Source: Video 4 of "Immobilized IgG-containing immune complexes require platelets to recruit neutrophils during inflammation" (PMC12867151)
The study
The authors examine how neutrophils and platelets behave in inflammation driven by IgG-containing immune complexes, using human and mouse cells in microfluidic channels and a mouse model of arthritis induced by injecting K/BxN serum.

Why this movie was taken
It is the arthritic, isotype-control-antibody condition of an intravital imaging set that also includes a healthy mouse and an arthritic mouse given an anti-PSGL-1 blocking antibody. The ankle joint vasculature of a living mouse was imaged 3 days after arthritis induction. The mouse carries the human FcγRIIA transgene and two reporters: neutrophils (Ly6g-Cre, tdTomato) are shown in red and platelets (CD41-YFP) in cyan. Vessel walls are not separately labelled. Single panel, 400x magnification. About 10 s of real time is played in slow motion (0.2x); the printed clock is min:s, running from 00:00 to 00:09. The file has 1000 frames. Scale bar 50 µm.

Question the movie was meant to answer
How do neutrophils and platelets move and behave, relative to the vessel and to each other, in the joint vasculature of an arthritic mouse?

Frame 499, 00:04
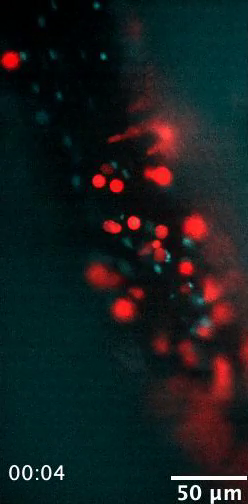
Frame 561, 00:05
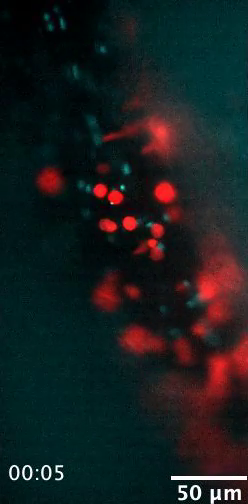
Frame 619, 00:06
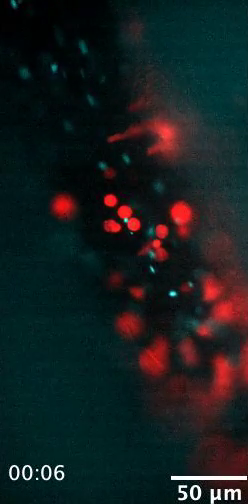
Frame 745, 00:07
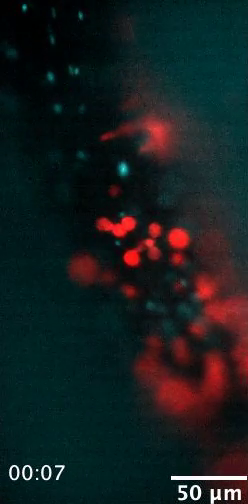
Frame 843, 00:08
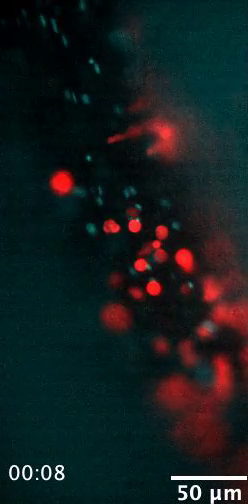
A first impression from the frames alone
On the opposite flank, successive neutrophils skip the same 60 µm of wall and are caught again at nearly the same point. Seen: one neutrophil slows upstream, is last sampled there at frame 542, and lies about 60 µm further on at frame 561, where it rolls again. About 3 s later another brakes upstream, is sampled at almost the same launch point at frame 827, and reappears about 65 µm on at frame 843, again rolling. The two launch points agree within about 5 µm, and so do the two landing points. The arrival at frames 86-115 also first slows within about 10 µm of that landing zone. The summary reported shared capture only for the near flank, so this is an independent repeat. Inference: the wall may carry a selectin-poor segment between two adhesive ones, or a bend or side inflow may lift cells off there. This is a property of place, not of cell. Established: tether failure gives random jumps, which would not predict matching start and end points.

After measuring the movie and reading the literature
Three rolling neutrophils skip the same wall stretch
In one inflamed joint vessel, three of three neutrophils that rolled in along the same side let go at nearly the same spot, drifted about 60 micrometres close to the wall, and were caught again at nearly the same spot; why is untested.

The wall was not stained and shear at the wall was not measured, so the cause below is inference. What is seen is a repeat: 3 of 3 neutrophils that rolled in along the left side of this arthritic joint vessel braked, let go within a 6 µm stretch, drifted 54-62 µm, and were caught within a 9 µm stretch. The skips are followed frame by frame. The first reader counted two; the early arrival at frames 86-115 is a third.

The skipping cells peak at 618-734 µm/s, near marginal platelets and well below free neutrophils at about 1.4-1.9 mm/s. They are released but probably stay near the wall. After landing, the two followed long enough roll at about 26 µm/s, slower than upstream.

Is it flow or wall? Platelet speeds fall by nearly half where cells land, which first looks like a drop in shear. Free neutrophils crossing the same stretch do not slow, so I infer that the focal plane nears the upper wall there. One of four free cells does speed up inside the gap, and left-side platelets speed up slightly toward it, so a small local effect stays open. No lasting platelet deposit sits at the landing; the same test finds a fixed platelet elsewhere.

Several measurements go against a strict rule of place. The third cell entered fast over wall where the first two rolled, and the first two made short hops at unmatched places. A mid-lane cell rolls inside the stretch the left cells skip, and another does not stop until further on. On the right flank, two of four rolling arrivals have a measured launch, at a similar axial level but with skips of only 21-30 µm; a third was lost in a breathing shift, perhaps leaving earlier, and the fourth was still upstream at the end. The shared level on both sides keeps geometry as the main rival.

Chance agreement is unlikely (p about 0.0002-0.002), but the test is post hoc and rests on three cells. The sampled frames of the healthy and anti-PSGL-1 movies offer no procession to compare.

The paper plots rolling as event counts; I found no map of where cells release or land. Printed P-selectin stripes make cells detach and reattach, and ICAM-1 hot spots are known in inflamed gut. New here is only the shared pair of ends in a living joint vessel. A longer recording with selectin and border staining would decide between patch and geometry.

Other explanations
1. Local 3D geometry (bend, bulge or side mouth changing near-wall shear), about 30%. For: five measured launches share one axial level across both flanks; platelet speed on the left rises slightly, 462 to 561 µm/s over s 0-160; one free cell is fastest inside the gap. Against: the other free neutrophils followed show no such change; rolling lanes stay about as far apart. Near-wall shear not measured.

2. Random tether failure, about 10%. For: short unmatched hops, L3's fast entry, only three cells. Against: p 0.0002-0.002, post hoc.

3. True flow slowing at the landing, about 5%. For: platelet speed falls from about 530 to 300 µm/s over s 150-235. Against: free neutrophils do not slow there, so I infer the focal plane nears the upper wall.

4. Collision, pulse or breathing, about 4%. For: a fast neutrophil passes just before or during the L1 and L2 launches. Against: none at L3; launches vary in breathing phase. Phases against a 3 Hz speed component run 0.27-0.57 in all five launches, which does not exclude pulse locking; that component may not be the pulse.

5. Stuck platelets or held cells catching arrivals, about 1%. No persistent cyan at the left landing (max 1.3; fixed-platelet control 186). Bright cyan accompanied the L1 landing (44-150), weak at L3 (19-40), none at L2 (up to 16).

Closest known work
PMC3110418 (opened), the nearest: HL60 cells on printed P-selectin stripes roll, detach at edges and reattach on a downstream stripe. Same: place-set detachment and recapture. Differs: made surface, in vitro; single cells were not followed across the gap.

PMC10378177 (opened): macrophages make ICAM-1 hot spots, scored in 25 µm wall segments of inflamed gut vessels, where neutrophils adhere. Same: patchy wall at this scale. Differs: adhesion and exit, not repeated rolling skips; gut, LPS.

PMC11351379 (not opened, abstract only): patchy endothelial adhesion molecules in septic lung.

PMC12867151 (source, opened): counts rolling, not where.

What is left as new: three successive neutrophils sharing both ends of one skip in a joint vessel in vivo. Nine searches found no such report, but they match only titles and abstracts of open papers, and older intravital work may hold it.

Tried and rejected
Sampling explanation: rejected by frame-by-frame tracks. Flow slowing at the landing: suggested by platelets, not borne out by free neutrophils. Bare ring round the vessel: rejected by C1. Stuck platelet at the left landing: none seen, control detected. Breathing: launches at varying phases. Pulse: inconclusive; several low-frequency peaks pass the shuffle control (95th percentile 42), so 3 Hz is not taken as the heartbeat. The free-cell finder failed in some frames (such as f541, 549, 553, 557); those were not used. Outline narrowing at s 160-180 not trusted because focus changes there. R3's fate was not resolved.

